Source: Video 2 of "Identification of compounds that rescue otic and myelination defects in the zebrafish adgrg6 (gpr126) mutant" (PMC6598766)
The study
Adgrg6 is an adhesion G protein-coupled receptor needed for inner ear development and peripheral myelination. The authors compare a weak and a strong mutant allele, then screen small molecules on whole mutant embryos using gene expression in the ear and in Schwann cells as readouts.

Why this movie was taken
It is part of the basic description of the ear in the strong allele, fr24 (a nonsense mutation predicting a severely truncated receptor). No compound is tested. A live, anaesthetised homozygous fr24 embryo in agarose was filmed by light-sheet microscopy; a wild-type sibling was filmed separately. GFP (shown in grey) marks the otic epithelium. Single panel: dorsal view of the right ear, anterior to the top. Anterior, lateral and posterior epithelial projections, which prefigure the semicircular canal ducts, are present; the posterior one is partly out of view. The lateral projection has an anterior bulge. Each frame is a maximum projection of about 20 µm, every 5 min for about 900 min (roughly 60 to 75 hours post fertilisation). Clock in minutes; scale bar 20 µm.

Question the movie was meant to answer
How do the epithelial projections in the mutant ear grow, move and behave relative to one another over time?

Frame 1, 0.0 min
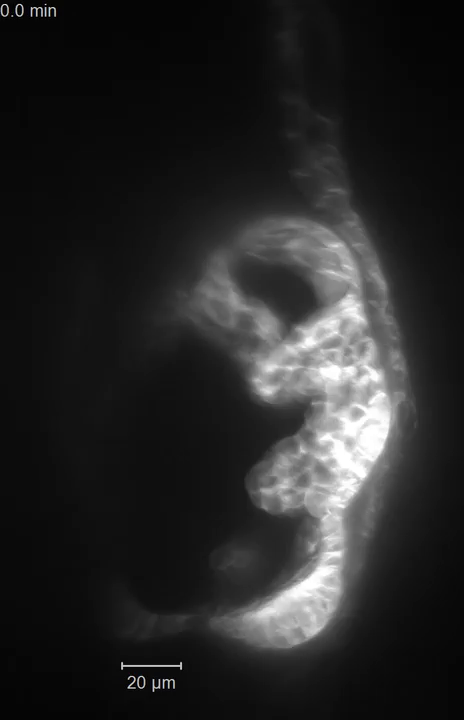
The developing inner ear is a fluid-filled epithelial sac whose walls push fingers of tissue into the lumen to build the semicircular canals. In wild-type zebrafish, matrix rich in hyaluronan fills the core of each projection and helps drive it inward. The anterior and posterior projections each meet a bulge of the lateral projection, adhere and fuse into pillars, and the lumen left around each pillar becomes a canal duct. Adgrg6 is expressed in the projections. Other work shows that in strong mutants matrix genes such as versican stay on when they should be switched off, and the projections overgrow without fusing. The movie asks how projections behave when this receptor is severely truncated.

At about 60 hpf, outgrowth in this fr24 ear is already advanced. The GFP-positive anterior projection reaches back to the anterior bulge of the lateral projection, and together with the anterior wall they enclose a pocket of lumen, probably part of the future anterior canal. The two tips abut or overlap, but a projection through about 20 µm cannot establish adhesion, let alone fusion. The lateral projection is broad and packed with outlined cells, with a second blunt lobe further back still free in the lumen. A faint knob near the posterior wall is probably part of the posterior projection.

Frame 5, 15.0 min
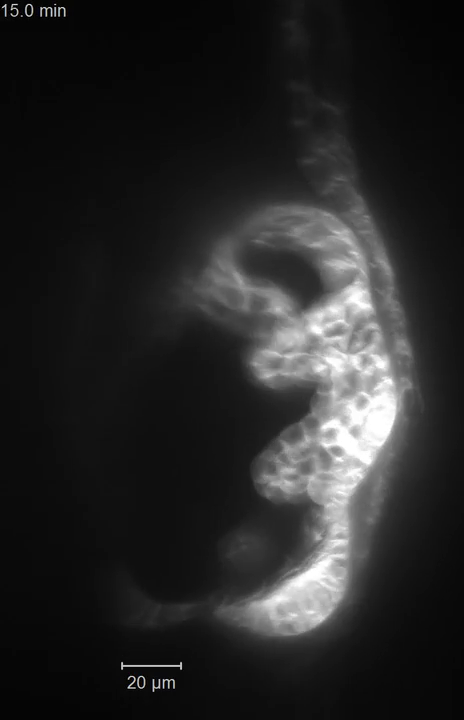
The anterior projection and the anterior bulge of the lateral projection are pressing further into one another, so their contact now runs along the front flank of the bulge. The whole ear drifts slightly, but relative to the lateral wall the corner where the two tissues meet has moved forward by several µm, mostly in the first 5 to 10 minutes, and the lumen pocket has become shallower. The bulge's straight front edge is now overlaid by hazy epithelium, probably the anterior projection's tip sliding over or beneath it, though a small change in depth could add to this.

Such a quick shift, with many of the lateral projection's cell outlines still recognisable, suggests tissue deformation and sliding rather than growth by division. Continued matrix swelling could supply the push. Sliding would suggest that the surfaces are not yet firmly attached, but fusion cannot be judged here. The lateral projection's posterior lobe remains free and essentially unchanged.

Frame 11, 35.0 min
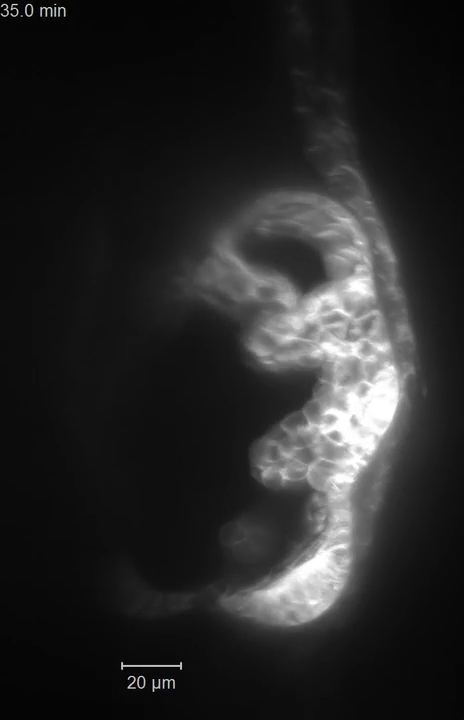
The anterior projection and the anterior bulge of the lateral projection stay pressed together, but the quick slide has stopped. The whole ear keeps drifting forward by about 4 µm, and the corner where the two tissues meet moves with it, so the lumen pocket hardly changes. What changes is the bulge: over 20 minutes its tip becomes blunter and broader at the front, and the cell outlines there give way to long streaks running along it. Cells at its surface are probably stretching or shifting under the contact, though a change in the depth sampled could contribute.

The hazy tissue on the bulge's front edge has sharpened into outlines continuous with the bulge, so it is more likely the bulge's own surface than the anterior projection's tip, as I suggested earlier; that weakens the case for sliding. A dimmer seam still partly separates the two tissues, giving no sign of fusion. The posterior lobe remains free, with little net advance.

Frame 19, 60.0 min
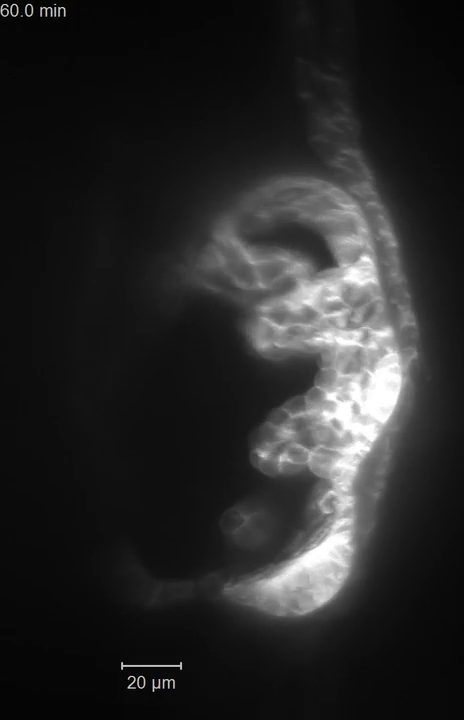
The anterior projection is swelling and pushing its tip farther along the front flank of the lateral projection's anterior bulge. Over 25 minutes, the whole ear drifts forward by another 4 to 5 µm. Beyond that drift, the corner where the two tissues meet advances several µm toward the lateral wall and forward, steadily rather than in a jump. The anterior projection's narrow tip becomes a rounded, thicker lobe with large cell outlines, reducing the lumen pocket to a crescent. The bulge's front flank flattens against it. Continued matrix swelling in the projection's core could account for this, though cells moving into the sampled depth may add to the apparent widening.

This tip advance makes some sliding or rolling of one surface along the other plausible again, so the earlier pause was temporary. A dark seam still separates much of the contact, so fusion is not evident. The lateral projection's posterior lobe and the knob near the posterior wall mostly move with the ear and remain apart.

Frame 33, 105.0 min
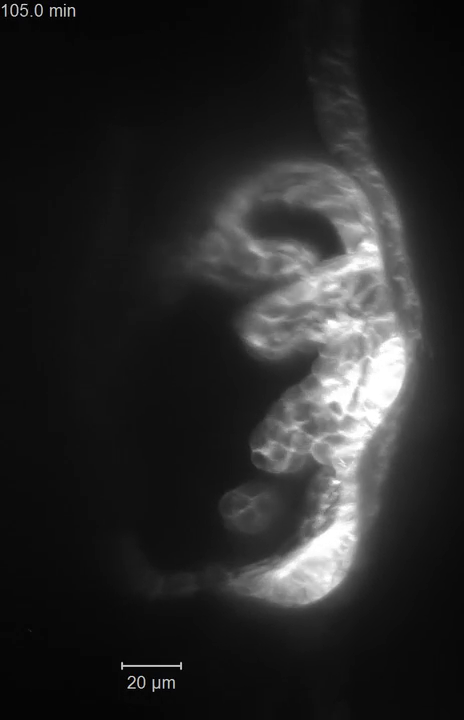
The anterior projection and the anterior bulge of the lateral projection are splaying apart along much of their contact. They now meet mainly near the anterior projection's tip, with a dark cleft opening between them on the central-lumen side. The anterior projection slims and the lumen pocket deepens again, so the swelling I described at 60 minutes was not lasting growth. The bulge lengthens by a few µm into the lumen, slanting backward, and from about 75 minutes its polygonal cell outlines give way to a smooth front edge with long streaks. Its surface cells are probably stretching over an extending core, though a shift in sampled depth could contribute. The separation argues against broad, stable adhesion, but it cannot exclude attachment at the remaining contact.

The knob I assigned to the posterior projection advances slightly faster than the ear drifts and shows clearer cell outlines. Its gap to the lateral projection's posterior lobe narrows from roughly 8 to 3 µm, so they are approaching but not touching in this view.

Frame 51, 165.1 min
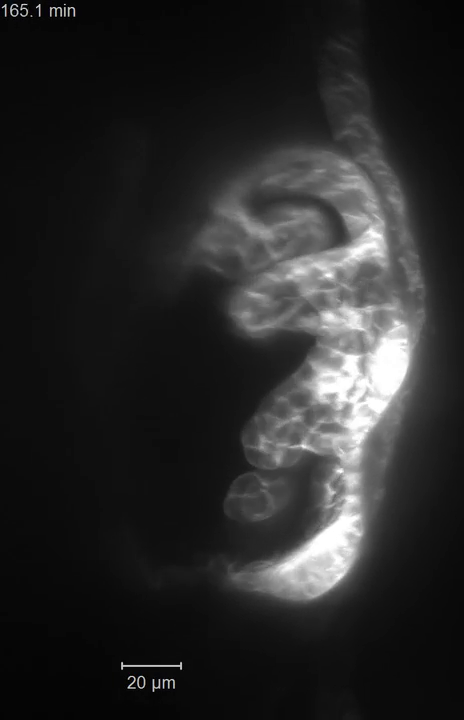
The anterior projection is growing past the anterior bulge of the lateral projection instead of joining it end to end. Its tip curls along the bulge's front flank toward the lateral wall and swells from roughly 12 to 20 µm thick, fastest over the first 30 to 40 minutes, leaving the lumen pocket as a narrow crescent. The slimming I noted at 105 minutes was therefore temporary. Persistent matrix production, known from strong mutants, probably inflates the core, though tissue rolling into the sampled depth could contribute. A dark seam persists between the surfaces, so they lie close without visible fusion.

The bulge lengthens by a few µm, and its streaks give way to large outlined cells, with long, straight edges near the tip by the end. Its surface cells may be spreading over an expanding core.

The probable posterior projection also looks slightly larger and has closed most of its gap to the lateral projection's posterior lobe. They nearly abut, but attachment cannot be judged.

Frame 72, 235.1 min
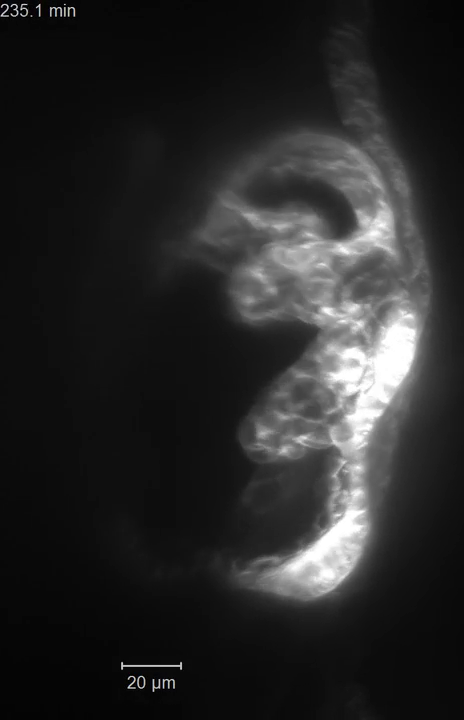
The lateral projection's anterior bulge is swelling forward into the anterior projection, which slims again. The bulge thickens from roughly 18 to 26 µm near its tip, its slanted front flank becoming convex. From about 200 minutes, the anterior projection loses much of its thickness and the lumen pocket deepens, so the swelling I described at 165 minutes was reversible too. A dim area at the bulge's base also enlarges, probably a matrix-filled core, which would fit continued matrix swelling. The bulge may be displacing the anterior projection sideways or in depth. The seam between them is now harder to follow, but overlapping surfaces could hide it as readily as fusion could erase it.

The front wall advances about 5 µm and the lateral wall about 3 µm while the back wall stands still, so the ear outline is lengthening rather than simply drifting. Beside the thick lateral-wall epithelium, a bright cell group rounds into a small hollow ring by about 215 to 225 minutes, perhaps a fold seen end-on.

The probable posterior projection fades from about 210 minutes without visibly retracting, so it has probably left the sampled depth. Its near-contact with the lateral projection's posterior lobe produced no visible join. A similar shift in depth could contribute to the changes in front.

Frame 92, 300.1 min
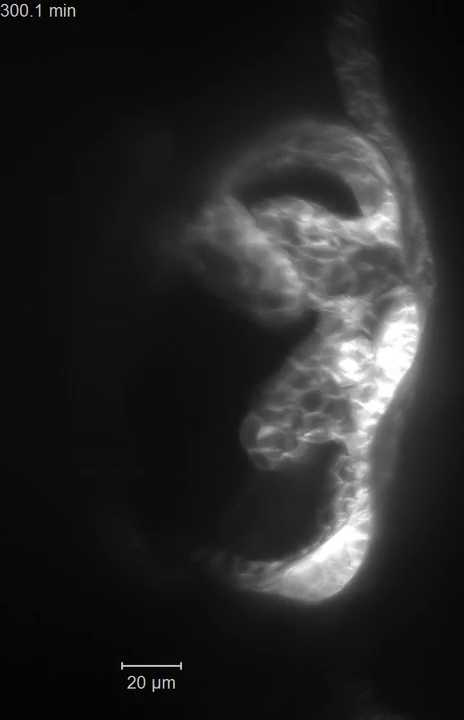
The anterior projection and the lateral projection's anterior bulge appear to be slipping past each other and trading places. The anterior projection, which lay in front of the bulge, now slants back across its tip on the central-lumen side, while the bulge reaches forward to border the lumen pocket. Until about 275 minutes the anterior projection thins and the bulge's tip grows hazy, then most of the exchange happens within 25 minutes. By the end, the bulge's small, crisply outlined cells bow into the pocket, and a clear oblique boundary separates them from the smoother anterior projection.

Such a fast rearrangement fits stored pressure, perhaps from swollen matrix, being released as one projection slides over or under the other, and it argues against stable fusion. It also supports displacement, as I suggested at 235 minutes, but part of the apparent bulge swelling then was probably overlapping anterior projection. A shift in sampled depth could exaggerate the swap, though the lateral projection's posterior lobe stays largely unchanged and free.

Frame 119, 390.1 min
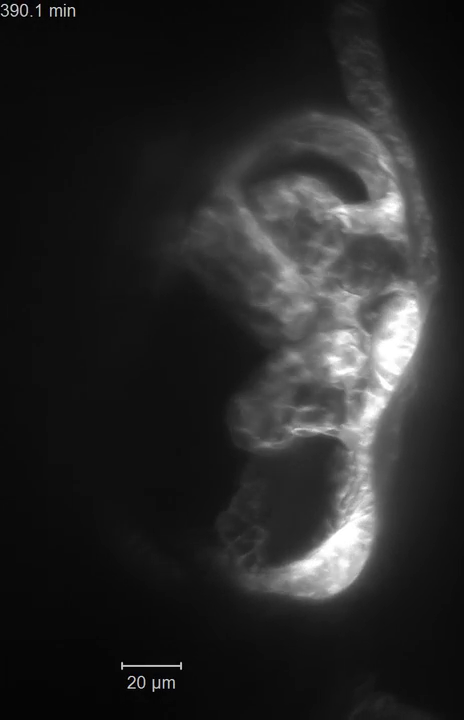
The anterior projection keeps sliding backward past the anterior bulge rather than fusing with it end to end. Its tip advances about 8 µm, and by about 375 minutes it has closed the notch in front of the lateral projection's posterior lobe. A straight, bright boundary persists along its flank against the bulge, so the two epithelia probably lie tightly apposed; there is no clear sign that they have merged, though adhesion could exist. The front wall moves about 3 µm the other way while the back wall stays put, so the tip advances against the ear's lengthening rather than being carried by drift.

The bulge rounds up into the lumen pocket, narrowing it to a crescent, and the dim area at its base enlarges and clears. Continued swelling of a matrix-filled core would explain both.

From about 340 minutes, faint epithelium reappears along the inner side of the posterior lumen, and by the end it shows polygonal cells and nearly reaches the posterior lobe. This is probably the posterior projection returning to the sampled depth, which supports its earlier loss from view, although growth may contribute. The lobe itself becomes blunter and hazier, with no visible join.

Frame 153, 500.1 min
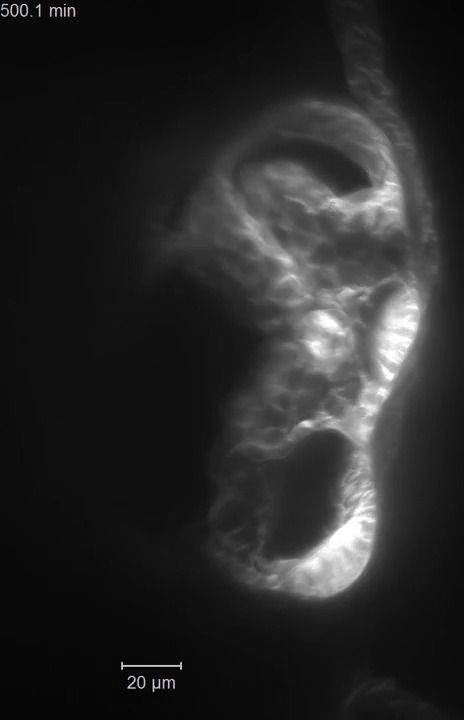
The posterior projection now extends along the inner side of the posterior lumen to the lateral projection's posterior lobe. From about 425 minutes, its thin, faint rim broadens gradually into a layer roughly 15 to 18 µm thick with large polygonal cell outlines, while the lobe's rounded tip grows hazy against it. Part of an oblique edge still marks the lobe, so contact or overlap is likely but fusion is not shown. Growth may contribute, as may more tissue entering the sampled depth.

In front, the anterior projection's tip draws back gradually, reopening the notch by about 6 µm by 440 minutes, but the notch is filled again by about 470 to 500 minutes. This was a brief retreat, as if the tip were pushing and yielding rather than anchoring. Its flank keeps a bright boundary with the bulge, whose dim core widens, crossed by fine strands, consistent with continued matrix swelling.

Within the lateral projection, the bright cell group beside the thick lateral-wall epithelium becomes a compact, rounded cluster, perhaps a fold seen end-on, as a dark cleft deepens between the two. The front wall moves forward about 5 µm while the back wall stays put, so the ear keeps lengthening.

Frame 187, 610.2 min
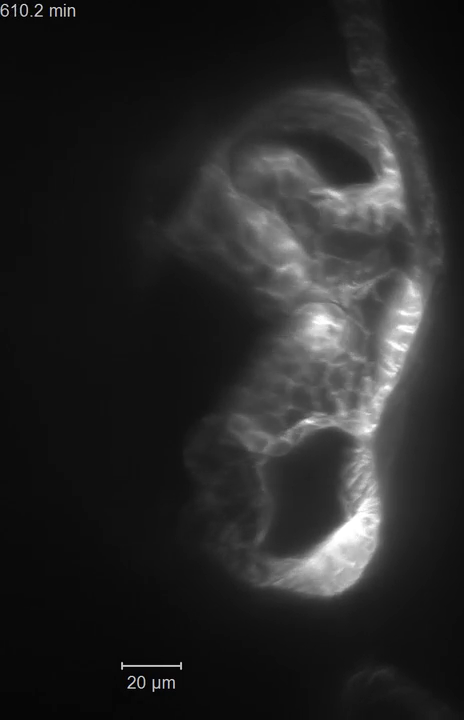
The anterior projection is broadening beside the anterior bulge, again without visibly fusing with it. From about 555 minutes, the narrow bright edge along their contact becomes a rounded, lobed band roughly 15 µm thick. Its tip shifts only slightly, ending just in front of the compact cell cluster. Persistent matrix production could be filling it, or its surface may be rolling into the sampled depth. An oblique boundary with the bulge remains, while the bulge's dim core narrows as thin epithelium appears behind it, so the core's earlier widening was not steady.

The cluster looks ring-like through much of the interval, then gains a thin rim across a narrow gap. This supports a fold or projection tip seen end-on.

Farther back, the posterior lobe resolves into a tight polygonal mosaic and its rear edge sharpens. The posterior projection narrows and then bulges again beside it, still with no demonstrable join. The front wall moves forward another 4 µm while the back wall stays put, supporting ear lengthening.

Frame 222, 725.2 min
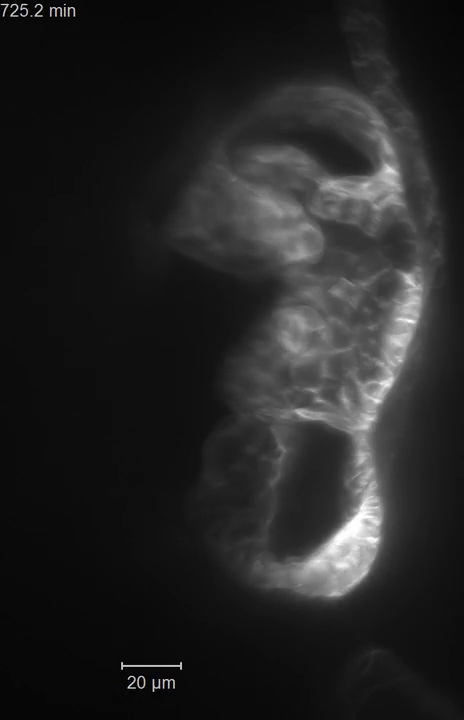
The anterior projection is rounding up into a thick, blunt lobe and pulling away from its earlier position in front of the compact cluster, still without visible fusion. Its slender band widens gradually from roughly 15 to 25 µm while its tip shifts forward by up to about 10 µm. Between about 705 and 725 minutes the tip pushes toward the lateral wall and gains a smooth, rounded outline, and a dark gap separates it from tall cells near the bulge's base. Matrix swelling could inflate it, although rolling into the sampled depth may contribute. Because this gap seems continuous with the dim area I called the bulge's core, that area may be partly lumen.

The cluster dims and resolves into a ring, supporting an end-on fold or tip, while polygonal cells fill the cleft beside it, perhaps from another depth.

Behind, the posterior lobe's rear edge straightens. The posterior projection advances about 4 µm toward the lateral wall, narrowing the lumen; its front corner abuts the lobe, but no join is demonstrable.

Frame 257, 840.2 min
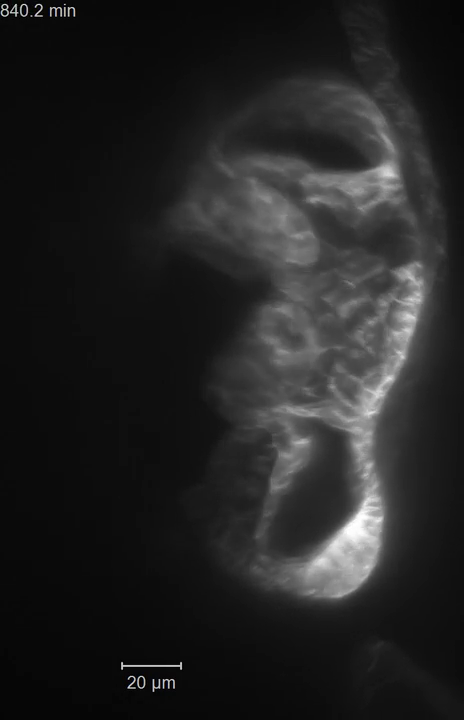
The projections keep deforming and crowding without visibly fusing. At the back the change is abrupt: between 725 and 730 minutes, the posterior projection's front corner becomes a bright, rounded knob bulging into the lumen beside the posterior lobe, then broadens into a brighter wedge. So fast a change fits tissue snapping forward or entering the sampled depth better than growth. Its rear part moves slightly away from the lateral wall. Persistent contact here makes adhesion possible, but no join is resolved.

In front, the bulge's domed surface sinks gradually by about 3 µm, so the lumen pocket deepens a little. The anterior projection stays thick, and the tall bulge cells that pressed close to it from about 745 to 780 minutes part again as a dark cleft reopens along its flank. That contact was therefore probably not firm adhesion, though tissue rolling through the sampled depth could mimic it.

The compact cluster opens into a clear, hollow ring and shifts about 6 µm toward the central lumen. This suggests epithelium around a matrix-filled projection core, or a fold around lumen, seen end-on. Beside it, the lateral projection's polygonal mosaic breaks into short, irregular outlines, perhaps from crowding or buckling.

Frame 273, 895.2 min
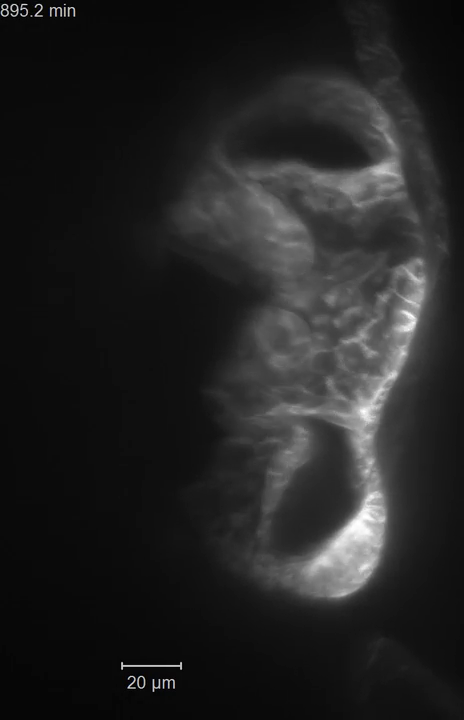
The projections stay crowded to the end, with surfaces still remodelling and no visible fusion. The ring beside the anterior projection becomes a smooth, rounded dome roughly 20 µm across, and its hollow centre dims and partly fills from about 865 minutes. A thin dark gap sharpens along its front and lateral side, which favours a separate fold or projection tip crossing the sampled depth over a pocket of lumen. The lateral projection's short, irregular outlines become fewer and more open, and one forms a clear loop about 10 µm wide by 875 to 885 minutes. Its cells may be spreading after the crowding I suggested at 840 minutes, or a different layer may have come into view.

The bulge's front surface sinks a further 2 to 3 µm into a nearly straight edge along the lumen pocket, while the cleft along the anterior projection's smooth flank stays open behind it. The posterior projection's front wedge rounds off beside the lobe, but no join is resolved. Over about 15 hours, repeated contact has thus produced swelling, sliding and separation but no demonstrable pillar, consistent with known fusion failure in strong mutants, though this single view cannot exclude adhesion.

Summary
Zebrafish canal ducts form when fingers of otic epithelium, pushed inward by hyaluronan-rich matrix, meet, adhere and fuse into pillars. Other work shows that adgrg6 mutants keep matrix genes on, and their projections overgrow without fusing (PMC11475505, PMC10952222). In this fr24 ear, the anterior projection already abuts or overlaps the lateral projection's anterior bulge at 0 min. It swells along the bulge's front flank by 60 min, splays away by 105, and curls past and swells again by 165. Between about 275 and 300 min the two appear to trade places, and the anterior projection then slants across the bulge's tip. It advances further by 390 min, draws back briefly by about 440, and rounds into a thick, blunt lobe by 725, with a cleft beside it that persists to the end apart from a close approach at about 745 to 780. The probable posterior projection nears the lateral projection's posterior lobe by 165 min, leaves the sampled depth, then reappears from about 340. It lies against the lobe from about 500 min, and its front corner abruptly bulges into the lumen at 730, with no resolved join.

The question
The movie answers this largely. The mutant's projections meet repeatedly and then swell, slide, overlap and separate, instead of settling into a stable pillar. The clearest evidence is at the front: the swelling at 60 min, the separation at 105, the exchange at 275–300, and the blunt anterior lobe beside an open cleft at 725 and 895. The wild-type sibling, filmed separately and about five hours younger, behaves differently: its posterior projection meets the posterior bulge once, at roughly 140 min, the contact stays closed, and the posterior lumen becomes a smooth enclosed ring. That comparison is one ear each, at different stages and mainly at different contacts. The mutant's posterior contact from 500 min onward lasts longer than its front ones, so adhesion there remains possible. A roughly 20 µm projection can make overlap look like contact and tissue rolling through depth look like growth, so local adhesion or fusion cannot be excluded.

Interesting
1. The anterior projection swells and slims repeatedly (60, 105, 165 and 235 min). Its matrix pressure may fluctuate, or contact may squeeze it. I am moderately sure of the shape changes but unsure that volume changes. Segmenting full stacks and labelling or digesting hyaluronan would test this.

2. A bright cell group beside the thick lateral-wall epithelium shows a small ring by about 215 to 225 min, stands apart as a compact cluster by 500, opens into a larger ring by 840, and becomes a dome about 20 µm across by 895. It could be an extra fold or a projection tip made by overgrown epithelium crowding in the lumen. I am fairly sure of the ring, but not of its identity, nor that the early and late rings are the same cells. Mosaic membrane labelling and reslicing would trace its connections.

3. The ear outline lengthens from about 146 to 176 µm. Most of this follows about 165 min, when the back wall stops moving while the front wall keeps advancing. The younger sibling's outline also lengthens, from about 127 to 145 µm, so lengthening itself is not peculiar to the mutant. This could be growth or fluid-driven expansion, and tilt could mimic it; ear swelling is known in adgrg6 mutants (PMC11475505). I am moderately sure of the apparent lengthening. Volumetric measurement with external landmarks, in stage-matched mutant and sibling, would test whether the mutant expands more.

